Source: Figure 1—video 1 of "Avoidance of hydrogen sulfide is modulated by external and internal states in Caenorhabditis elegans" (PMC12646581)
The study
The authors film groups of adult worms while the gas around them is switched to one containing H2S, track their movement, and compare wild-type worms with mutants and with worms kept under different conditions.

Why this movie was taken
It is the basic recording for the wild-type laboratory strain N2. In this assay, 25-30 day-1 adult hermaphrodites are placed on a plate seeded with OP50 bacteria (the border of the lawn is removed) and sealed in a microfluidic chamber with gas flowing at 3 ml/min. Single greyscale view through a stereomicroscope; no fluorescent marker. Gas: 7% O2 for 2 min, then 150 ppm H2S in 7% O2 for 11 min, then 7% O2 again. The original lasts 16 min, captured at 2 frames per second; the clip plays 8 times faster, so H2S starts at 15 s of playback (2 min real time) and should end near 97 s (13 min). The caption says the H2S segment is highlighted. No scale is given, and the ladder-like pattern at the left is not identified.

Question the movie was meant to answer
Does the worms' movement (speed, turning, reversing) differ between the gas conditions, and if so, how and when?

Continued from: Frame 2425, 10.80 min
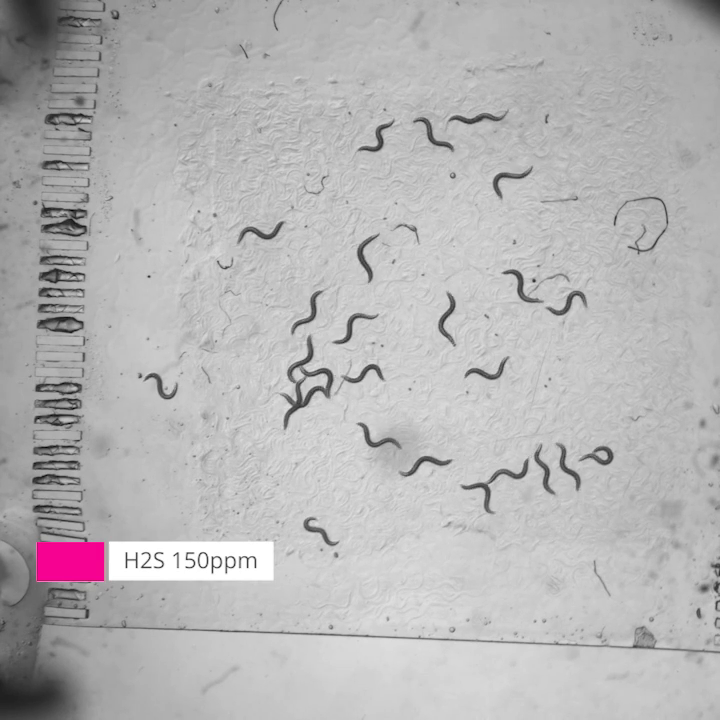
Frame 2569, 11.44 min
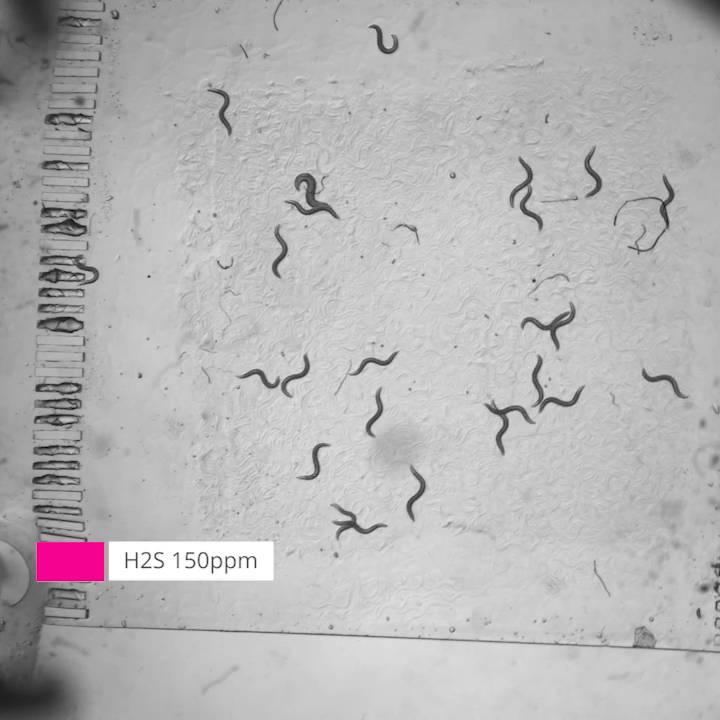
The worms sustain the H2S-evoked search state after about 9.4 min of nominal exposure, and they now spread more widely. At 11.44 min one animal is hooked beyond the upper lawn, several lie toward the right edge, and the central lawn has thinned. Food still holds most of them, but dispersal reflects continued forward drive rather than fatigue.

The worm that crossed the left margin shows what happens off food: it closes into a tight ring from about 10.82 to 10.93 min, opens and crawls about a body length farther out, then rings again from about 11.10 to 11.23 min. These are two separate coils, each held for roughly 7–8 s, longer than a typical omega turn, and the worm next moves outward to the ladder-like structure instead of returning. Repeated turning resembles the local search known after food loss, although H2S could drive it too.

The left knot loosens by 11.01 min, and a right-hand tangle containing a ringed worm separates by 11.12 min. New contacts form elsewhere, so stable aggregation remains unlikely.

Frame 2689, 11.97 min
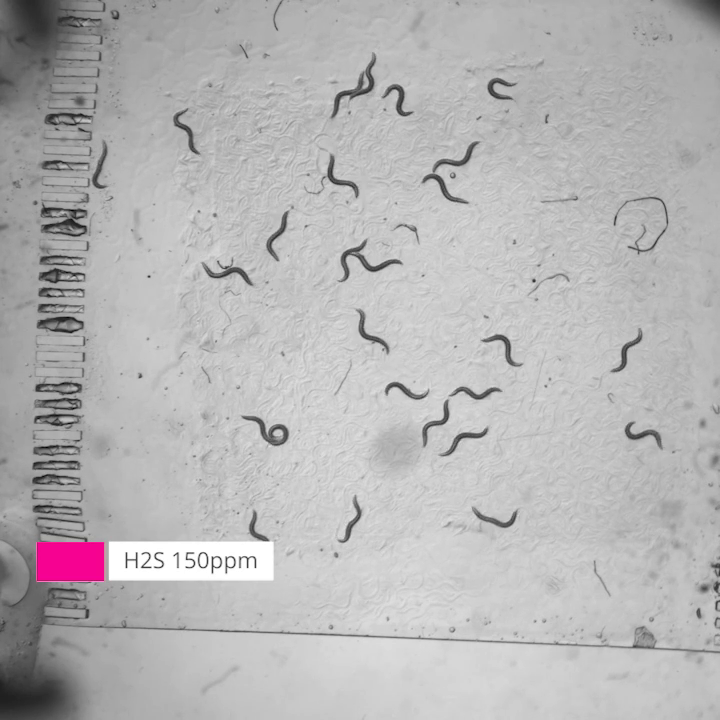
After almost 10 minutes of nominal exposure, the worms sustain the H2S-evoked search state, but the wider spread at 11.44 min was a passing fluctuation rather than progressive dispersal: by 11.97 min they occupy the upper and central lawn again.

The animal hooked beyond the upper lawn closes into a ring at 11.53 min, opens by 11.62 min and heads outward to the edge of view. A worm there at 11.80 min, probably the same one, then appears to rejoin the lawn. The worm at the ladder-like structure rings by 11.62 min, opens by 11.71 min, then follows that boundary upward for over a body length. Deep turns thus redirect off-food animals without ensuring immediate return; touch may guide the boundary-following worm.

The upper-left knot separates by 11.80 min. Near the centre, two or three worms align side by side at 11.71–11.80 min, then part by 11.88 min, consistent with transient mechanical coupling. Crawling remains vigorous, without evident adaptation or energetic failure.

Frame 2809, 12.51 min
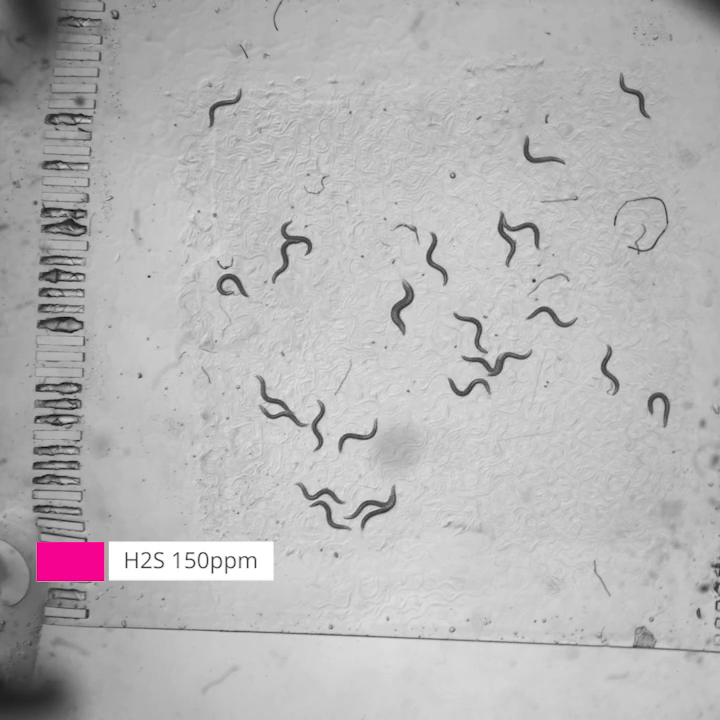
After about 10.5 min of nominal exposure, the worms still maintain the H2S-evoked search state. With the gas due to switch back near 13 min, this is effectively the last pre-recovery reference, and it shows no collective slowing that would signal adaptation or failing muscle ATP.

The boundary-following worm finally returns to food: it bends sharply against the ladder-like structure at 12.06–12.15 min, leaves it by 12.24 min, and covers over two body lengths to the upper-left lawn by 12.42 min. Reorientation can therefore bring an off-food animal back, although nothing here shows whether food odour guided it or chance did.

Turning circuits remain active elsewhere. The lower-left ring at 11.97 min opens by 12.06 min, and a worm at the right edge rings at 12.33 min, opens, then hooks again by 12.51 min with little travel, if it is one animal. Two central worms come to lie flank to flank by 12.51 min, probably through touch and surface-film adhesion, while other contacts keep re-forming, so stable aggregation remains unlikely.

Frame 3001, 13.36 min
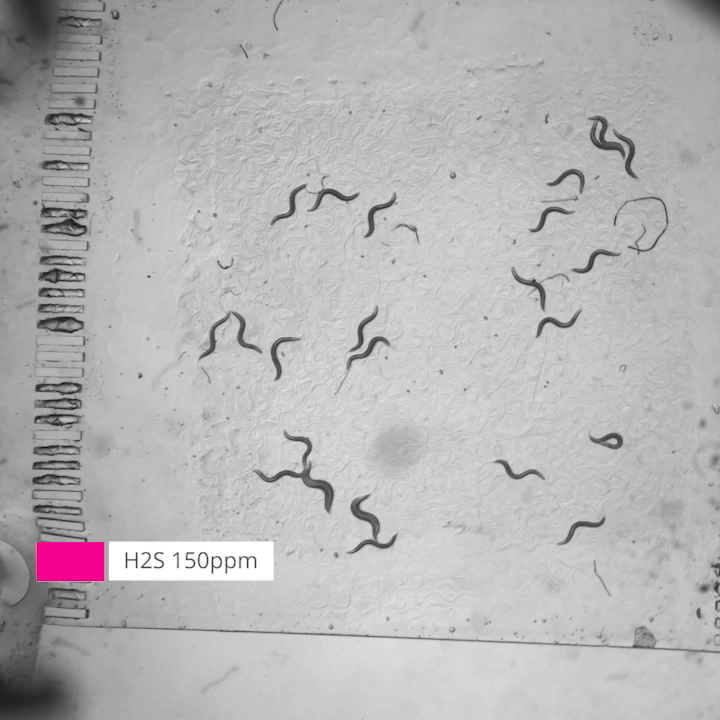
The worms keep roaming and turning past the nominal 13 min switch, with no clear post-switch slowing. The H2S marker is still on at 13.36 min, so the shutoff may come later than scheduled, and even after it, chamber washout and sulfide clearance from tissue would probably delay relief. Recovery therefore cannot be judged yet.

Turning circuits remain active. Near the lawn centre, one worm is tightly coiled at 12.79 min and U-shaped by 12.94 min. Another rings below the lawn at 12.65 min and is hooked at 12.79 min; probably the same animal then heads farther outward, so a deep bend need not return it to food. A loop at the right at 13.36 min shows that sharp turns continue.

The right-hand tangle of about five worms loosens, shifts toward the centre and is largely dispersed by 13.22 min. New side-by-side contacts form at the upper right and lower left, again favouring brief mechanical coupling over stable aggregation.

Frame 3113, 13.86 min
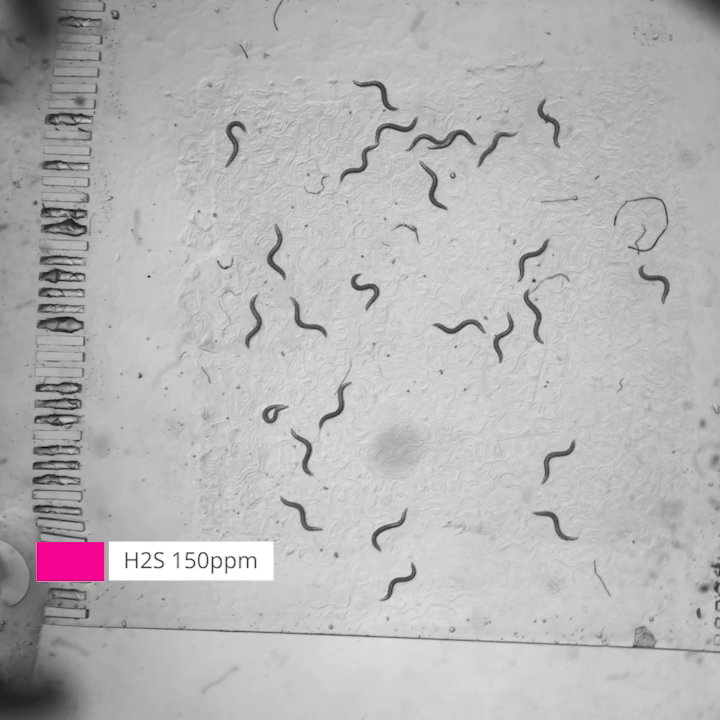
The H2S-evoked search state persists, and sharp turning peaks. Around 13.75 min about five worms are coiled or ringed at once, scattered over the left, lower and right lawn, matching the densest turning so far, while typical speed stays near 0.18 body lengths per second. Most worms still change position every 5 s, so muscle energy supply shows no general failure. The H2S marker is still on, giving nearly 12 min of exposure, but the caption puts the switch near 13 min. The burst could thus be ordinary fluctuation under H2S or a reaction to gas already starting to change.

One of these worms, left of centre, bends into a hook at 13.70 min, closes into a ring at 13.78 min and reopens by 13.86 min in nearly the same place, probably an omega turn. Another at the lower left stays put from about 13.55 to 13.86 min, going from hooked and S-shaped bends to a ring, perhaps repeated reversals and turns before a new run; its continuing bends argue against paralysis.

The lower-left bundle holds for about 15 s, then separates by 13.70 min. At the upper lawn, worms meet end to end and side by side, then spread out, again fitting transient contact.

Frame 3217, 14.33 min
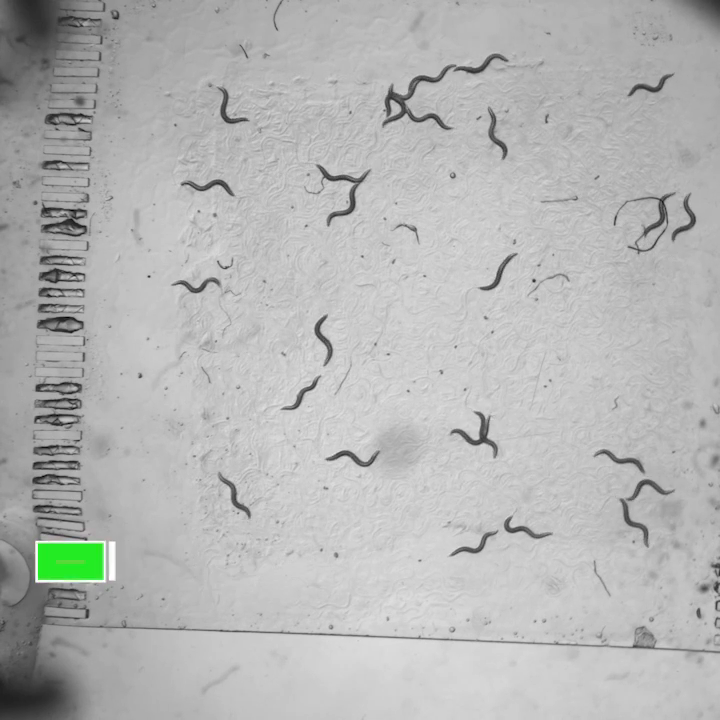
Sharp turning all but stops here, while fast crawling continues. The last tight coils of isolated worms close and open by about 13.97 min, and none of these worms coils again through 14.33 min, although coiling was at its densest only a few seconds earlier. Typical speed is still 0.16–0.19 body lengths per second, so forward drive outlasts the turning drive, with perhaps a slight slackening near the end.

The H2S marker begins to disappear at about 14.30 min, after roughly 12.2 min. Turning thus falls before the marker does. Gas may have been replaced nearer the scheduled 13 min, with chamber washout delaying the effect; fluctuation or adaptation of turning alone is also possible. Since O2 should stay at 7%, H2S removal, delayed by washout and sulfide oxidation in the tissues, should dominate any later change.

One worm has already stopped. The lower-left animal uncoils by 14.03 min, shifts about half a body length, and from about 14.08 min keeps nearly the same posture and place, so its turn led to a pause rather than a new run. At the upper lawn, one worm rings at 13.94–14.02 min among touching neighbours; they entwine and align through 14.25 min, then begin to fan apart, again transient coupling.

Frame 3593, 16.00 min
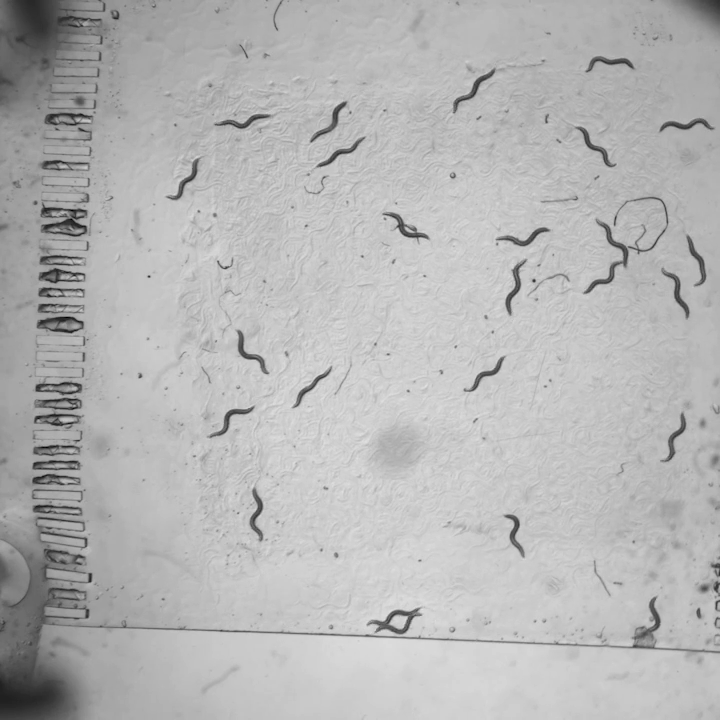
With the H2S marker off, the population slows together: typical speed falls from about 0.15 body lengths per second at 14.4 min to about 0.07 by 14.9 and 0.04 by 15.0 min, the pre-exposure level. It then stays near 0.05–0.07, so command circuits have released the search drive in most animals within about 40 s of the marker. No isolated worm closes into a tight coil after about 14.45 min, so both parts of the H2S response, speed and sharp turning, have ended.

Some worms dwell outright. The animal left of the lawn centre that uncoiled at 14.03 min remains in nearly the same place to 16.00 min, and another at the lower lawn does so from 14.88 min. Others still crawl slowly, and many now lie along the right and upper margins. Most bodies hold shallow, relaxed crawling waves.

Such fast reversal fits signalling that tracks the gas, although sulfide clearance from mitochondria could follow the same time course. Exhaustion is unlikely, because crawling stayed fast throughout H2S and slowed only near its removal, but it is not excluded. If the gas was changed at 13 min as scheduled, recovery began later than the marker suggests.

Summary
C. elegans crawls as motor neurons pass dorsoventral bends along its body-wall muscle, while command circuits select forward runs, reversals and turns. Before H2S (0–2 min), wild-type worms foraged slowly, typically at about 0.04–0.05 body lengths per second, with rare deep turns. The first half-minute of nominal exposure changed neither. Tight coils, probably omega turns, became more frequent from about 3.2 min, and speed then rose to about 0.16 body lengths per second by 4.7 min. This fast, frequently turning search state lasted to about 14 min with reversible pauses, brief contacts and no collective exhaustion or adaptation, so muscle kept enough ATP for sustained crawling. It may be driven by sensory neurons or by early mitochondrial stress, which the movie cannot separate. Tight coiling stopped at about 14.0 min, just before the H2S marker went off near 14.30 min, and by 15.0 min the population had slowed to its baseline speed.

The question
The movie answers this largely for speed and turning. Speed roughly quadrupled: onset lagged the marker by about 2 min (half-rise near 4.2 min), the plateau of 0.15–0.20 body lengths per second held from 4.7 to about 14.3 min, and recovery was rapid and collective (back to about 0.04–0.07 from 15.0 min). Tight coils rose from about 0.1 to about 1 per worm per minute (for example near 5.02, 6.98 and 13.75 min) and fell to essentially none after 14.0 min. Unlike ordinary roaming, which has few turns and reversals [PMC10752585], this state combines speed with turning. Reversals are clear in individual animals (near 4.2 and 5.2 min). Possible cases were several times commoner during exposure than before it or in the last minute, but swapped identities in crowds and faster travel inflate that count, so the change is only suggestive. One recording without a mock gas switch cannot prove causation. The marker outlasted the scheduled 13 min end, so recovery lag cannot be stated exactly.

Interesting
1. Turning changed before speed at both ends: coils rose about 1 min before speed reached half its gain, and stopped about half a minute before speed was half lost. Separate circuits or different H2S thresholds may control them. Confidence is moderate from one recording. Repeats with a measured chamber gas trace, and imaging of turning and forward-command neurons, would test this.

2. Fast worms drew inward. Roughly 30% of isolated worms lay at or beyond the lawn margin before H2S, about 10–20% during it from 4.5 min, and about 45% in the last minute. This is surprising, since roaming on food is linked to leaving it [PMC10752585]; frequent turning may trap worms locally. Confidence is moderate for the pattern, low for the cause. Lawn exits could be compared in turn-defective worms.

3. Several worms paused during H2S, then crawled away (8.66, 9.05, 9.30 min), whereas one that stopped at 14.08 min stayed put to the end. The first pauses suggest state switching rather than energy failure; the last may be an early return to dwelling. I am fairly confident that the pauses were reversible, but not of their cause. Imaging command-interneuron calcium alongside an ATP sensor would help.

